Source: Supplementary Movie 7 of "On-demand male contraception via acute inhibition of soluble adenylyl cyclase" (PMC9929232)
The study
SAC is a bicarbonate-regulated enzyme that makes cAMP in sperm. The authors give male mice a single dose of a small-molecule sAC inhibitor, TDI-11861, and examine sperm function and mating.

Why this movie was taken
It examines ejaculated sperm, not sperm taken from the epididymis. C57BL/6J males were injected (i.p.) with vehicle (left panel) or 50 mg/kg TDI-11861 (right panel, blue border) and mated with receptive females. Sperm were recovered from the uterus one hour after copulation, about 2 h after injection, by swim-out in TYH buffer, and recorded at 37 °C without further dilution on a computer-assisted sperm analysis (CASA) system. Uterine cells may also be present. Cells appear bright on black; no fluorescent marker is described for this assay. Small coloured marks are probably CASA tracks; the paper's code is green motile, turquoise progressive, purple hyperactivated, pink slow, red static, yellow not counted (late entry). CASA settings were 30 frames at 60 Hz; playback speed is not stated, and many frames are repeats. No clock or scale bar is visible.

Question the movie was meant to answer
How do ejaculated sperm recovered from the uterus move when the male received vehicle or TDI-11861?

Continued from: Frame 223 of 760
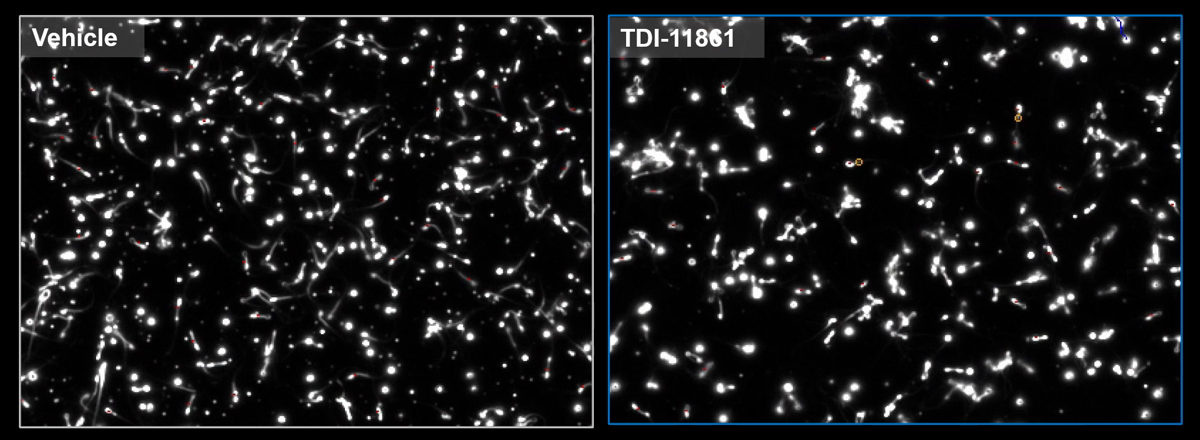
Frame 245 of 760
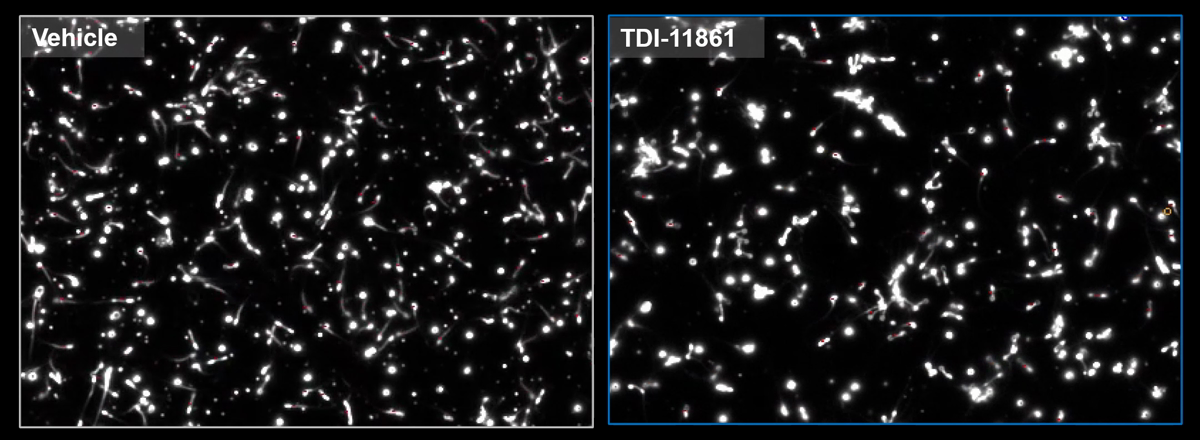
Vehicle sperm steer as well as push. The swimmer beside the fixed pair of round cells first heads toward them, then turns while touching them and leaves on the far side, its tail still doubled; uneven bending or contact with the cells could cause the turn. Near the granular body, one sperm pulls away on one side and another seems to leave on the opposite side, while the straight neighbour stays. Later, swimmers crowd into a tangle.

Most TDI-11861 sperm beat without getting away. The two isolated cells with late-entry marks show this clearly: one swings its head from side to side about two and a half times during the recording, roughly five swings a second if it lasts half a second, yet gains only about two head lengths; the other gains about three, head leading and tail trailing. They go in different directions, which drift would not explain. Dynein is thus cycling at low cAMP, but each beat yields little thrust. The clump opens gradually from about the middle of the stretch, its members waving as they spread. This replays the same recording, so it cannot show recovery.

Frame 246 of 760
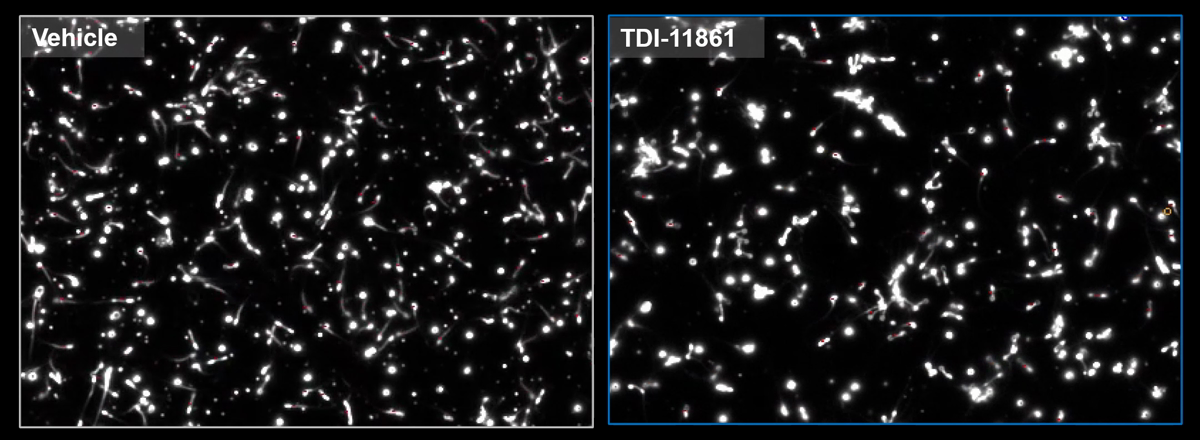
Neither sample visibly changes over this step. Vehicle sperm keep the same head positions and tail bends, including cells already seen swimming, and the treated sperm and the opened clump are equally unchanged. Dynein is unlikely to have stopped in every vehicle flagellum at once, so this is almost certainly a held image near the end of the recording rather than a pause in beating. It adds nothing about cAMP-driven motility, and the stillness of the TDI-11861 sperm here is not further evidence of sAC inhibition.

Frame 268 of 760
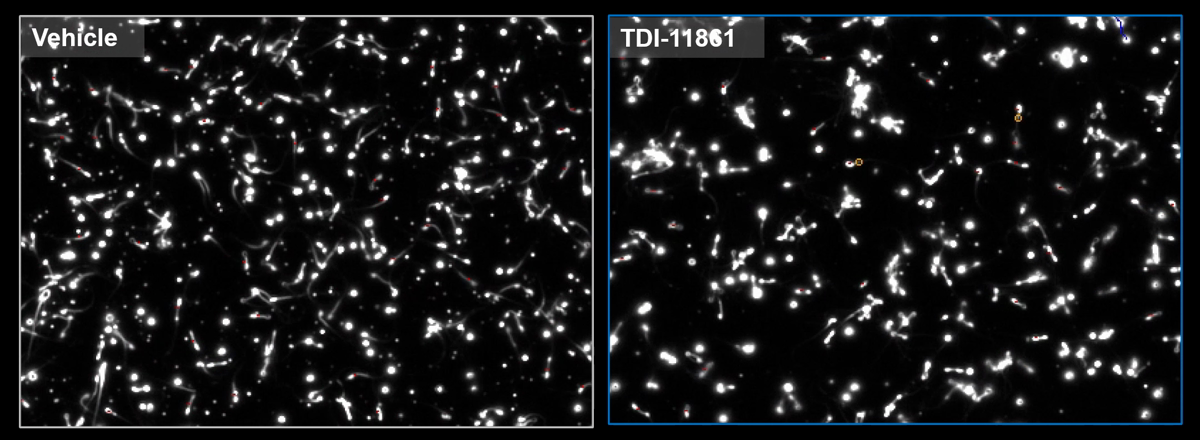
Vehicle sperm sometimes bend in company: away from the fixed pair of round cells, two or more flagella draw close, curve the same way and merge into one broad arc while their heads stay distinct. Closely spaced beating flagella can be coupled through the fluid, but here the sperm may only be crossing or loosely touching. Meanwhile the doubled-tail swimmer reaches the fixed pair, turns while touching it and moves beyond, and others gather into a tangle, all consistent with dynein working under intact cAMP–protein kinase A signalling.

TDI-11861 sperm and clumps keep their places while their heads and midpieces go on swinging. The two isolated late-entry cells advance only slightly with each swing, so each still beats but with little thrust, as expected at low cAMP.

By the end, the vehicle swimmer is back before the pair and the treated cells have reset, so the recording has restarted; neither persistence nor recovery is tested.

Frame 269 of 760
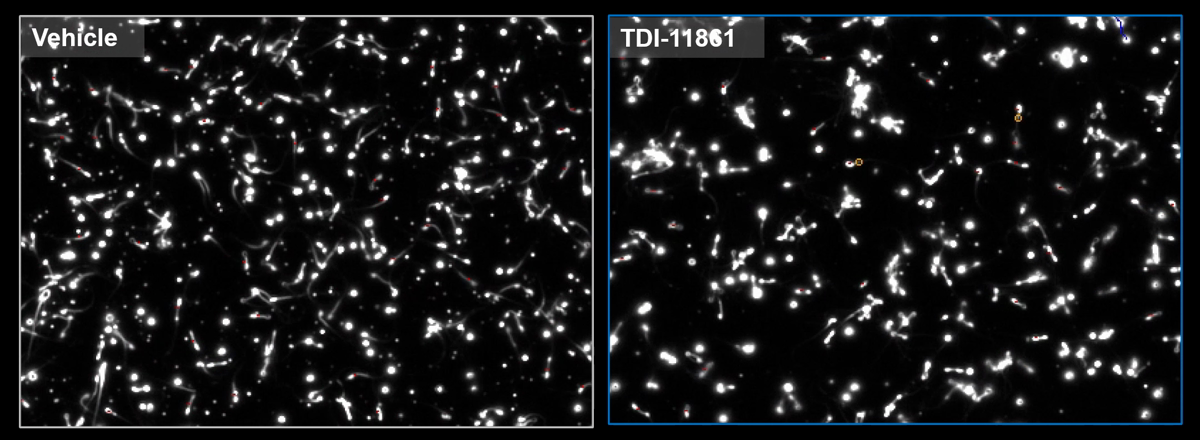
Neither sample visibly changes over this step. The vehicle swimmer below the fixed pair of round cells keeps the same head position and doubled tail, and the treated sperm, including the two late-entry cells that creep in other stretches, are equally unchanged. Every vehicle flagellum is stopped mid-bend, including those of cells already seen swimming. Dynein is very unlikely to pause in all of them at once, so this is almost certainly a held image near the start of the restarted recording. It says nothing new about cAMP-driven beating in vehicle sperm, and the stillness of the TDI-11861 sperm here should not be counted as further evidence of sAC inhibition.

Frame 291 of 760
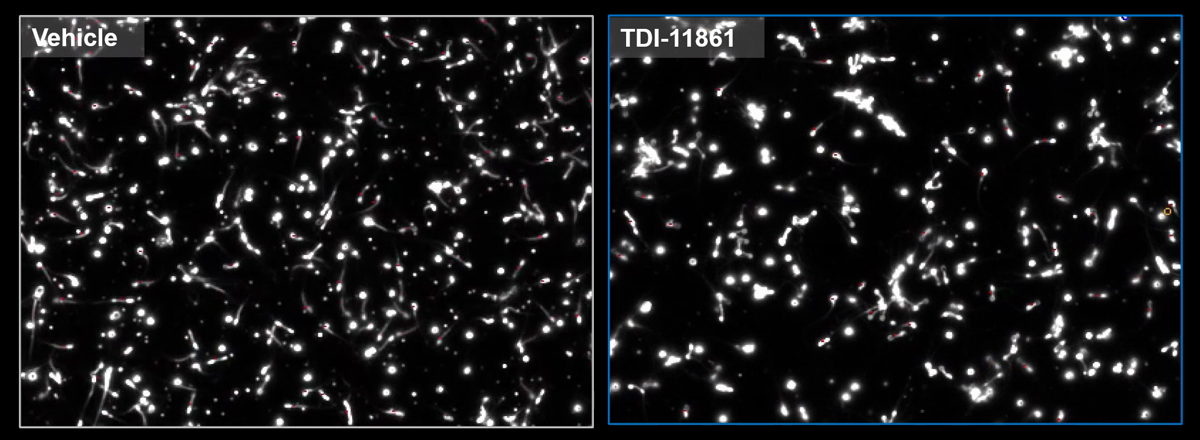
Vehicle sperm that had been in close contact break away under their own power. From the granular body, two now clearly leave, one sideways and one the opposite way from where the straight neighbour lies, each with a bending tail, while that neighbour stays put. This makes loose contact likelier than tight adhesion. Yet another sperm goes on turning between the granular body and the round cell without leaving, so some contacts do hold a beating cell. The other known swimmer again touches the fixed pair of round cells, turns and moves beyond it.

Most TDI-11861 sperm stay where they are but keep rocking. The two late-entry cells creep in their separate directions, and another at the field edge seems to edge slightly inward, so it may be a slow entrant. The familiar clump lengthens gradually and links up with a smaller clump beside it, its members visibly waving; their beating probably pulls it out, though passive loosening is possible.

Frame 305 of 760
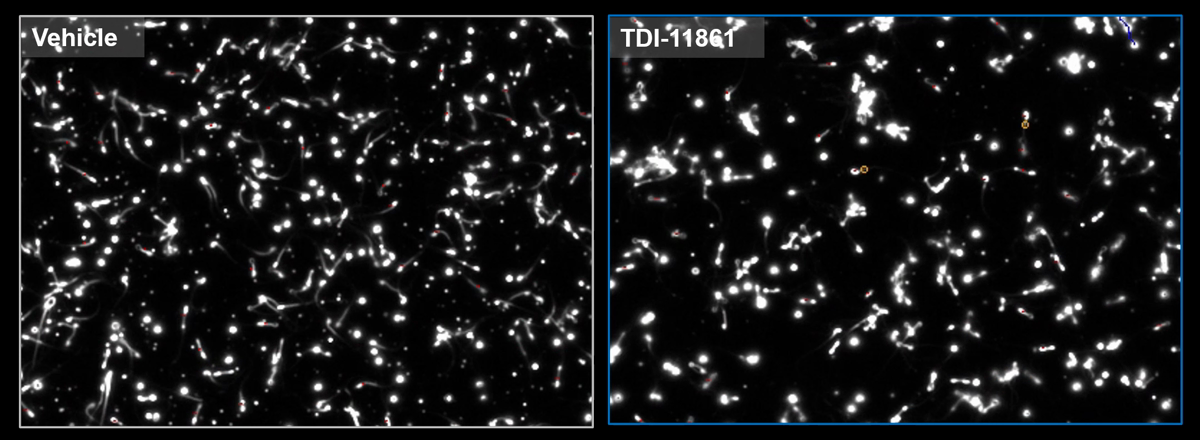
Vehicle sperm again steer along the fixed round cells and leave the granular body on two sides, while its straight neighbour stays. Away from these groups, the momentary V-shaped vehicle mark coded hyperactivated returns because the recording replays. It lies across sperm that barely move, one pointing into each arm of the V, so it probably traces a jump between neighbouring cells and not a head thrown sideways by large asymmetric bends. Hyperactivation is therefore not shown here.

Most TDI-11861 sperm still rock in place and the two late-entry cells barely advance. By the end, an angular mark coded hyperactivated joins a bright round body just inside the field edge, but that body keeps its place among its fixed neighbours and no cell is seen travelling along the mark. It does not show a vigorous treated swimmer.

The recording restarts twice, the second time before the swimmer gets clear of the pair, and at the second restart the whole picture is displaced by about a head length. The swimmer's return, the clump's compact shape and that common shift are therefore not behaviour.

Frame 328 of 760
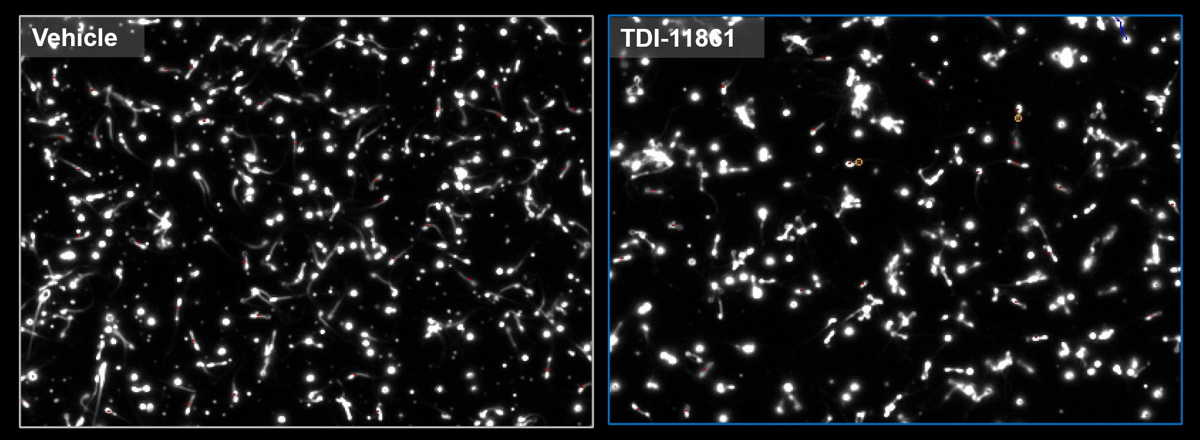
Little new sperm behaviour can be read here. At both ends, the vehicle sperm are in nearly the same arrangement, including the doubled-tail swimmer below the fixed pair of round cells and the sperm at the granular body; a few flagella differ slightly in curve. These are matching moments of the recording, not a pause in beating. Between them, decoding damage hides individual cells; a fragmentary track marked progressive would fit sustained headway by a vehicle sperm, but the cell under it cannot be seen.

Both late-entry TDI-11861 sperm shift slightly, but in the same direction and by about the same amount as the round cells, clumps and vehicle field. That is a displacement of the picture, not weak swimming, so creeping has to be judged against fixed neighbours. The mark near the treated field edge still ends on the same unmoving round body, which again argues that it is not a swimmer. The interval neither strengthens nor weakens the case for sAC inhibition.

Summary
Mouse sperm swim when dynein bends the flagellum. Bicarbonate-stimulated sAC makes cAMP, which activates protein kinase A and speeds the beat. In the vehicle sample, many ejaculated sperm bend their tails and travel head-first while round, probably uterine, cells stay put (frames 1–24, 93–116, 180). Some turn while touching fixed cells, leave contacts or gather into a tangle (frames 222–246); others stay stuck or immotile. In the TDI-11861 sample, sperm are not still: singly or clumped, many swing the head and midpiece from side to side, but they remain within a few head lengths of where they began (frames 1–24, 222–245). A few creep by two or three head lengths, and one clump opens into a row as its members wave (frame 246).

Frames 1, 116 and 328 show nearly the same arrangement because a brief recording repeats. At the stated CASA settings it lasts about half a second, so sustained motility and recovery were not tested. Frames 117, 246 and 269 are held images, decoding damage obscures parts of frames 153–176 and 305–328, and the picture is displaced at 153 and 305.

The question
Partly answered. Ejaculated vehicle sperm include many that beat and progress, whereas most TDI-11861 sperm beat in place, so the block on progress appears to persist after ejaculation and an hour in the female. From one image to the next, treated heads move about as far as vehicle heads; the difference is net travel. Among cells followed automatically, some vehicle sperm gained more than about five head lengths and no treated one did. Frame 223 shows this across the restart. Sperm lacking sAC, ejaculated or epididymal, also only vibrate (PMC10160483), so lost sAC–cAMP drive is the likely cause. The movie shows one field per treatment, clumping differs between samples, and cAMP was not measured. It therefore cannot give motile fractions, establish the mechanism or exclude sticking as a contributor. The hyperactivated marks do not help: in the vehicle one flashes across cells that stay put, and in the treated sample one ends on an unmoving round body (frames 206, 305).

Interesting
First, treated flagella cycle but gain little ground, one cell swinging about two and a half times for two head lengths (frames 222–245). The observation is clear; whether thrust is too small or tails are stuck is not. In another movie of this study, epididymal sperm taken 1 h after the drug look much stiller than these. Ejaculation may partly wake them, or some inhibitor may have left: on purified sAC at 37 °C it stays bound for about six and a half minutes (PMC9554468). Film both kinds of sperm at high frame rate with a cAMP sensor, then add a permeable cAMP analogue.

Second, treated sperm lie more in clumps, and one opens into a row (frames 222–246, 291). Beating without progress may fail to separate sperm, or adhesion itself may differ. The opening is clear; its cause is a guess. Compare clumping across many males, with gentle dispersal and a dynein inhibitor.

Third, vehicle sperm turn against round cells and leave granular bodies (frames 245, 291), so contact may be loose and overcome by beating. The departures are fairly certain; the cells' identity is not. Label leukocytes and epithelial cells, and compare detachment at high frame rate with and without inhibitor.

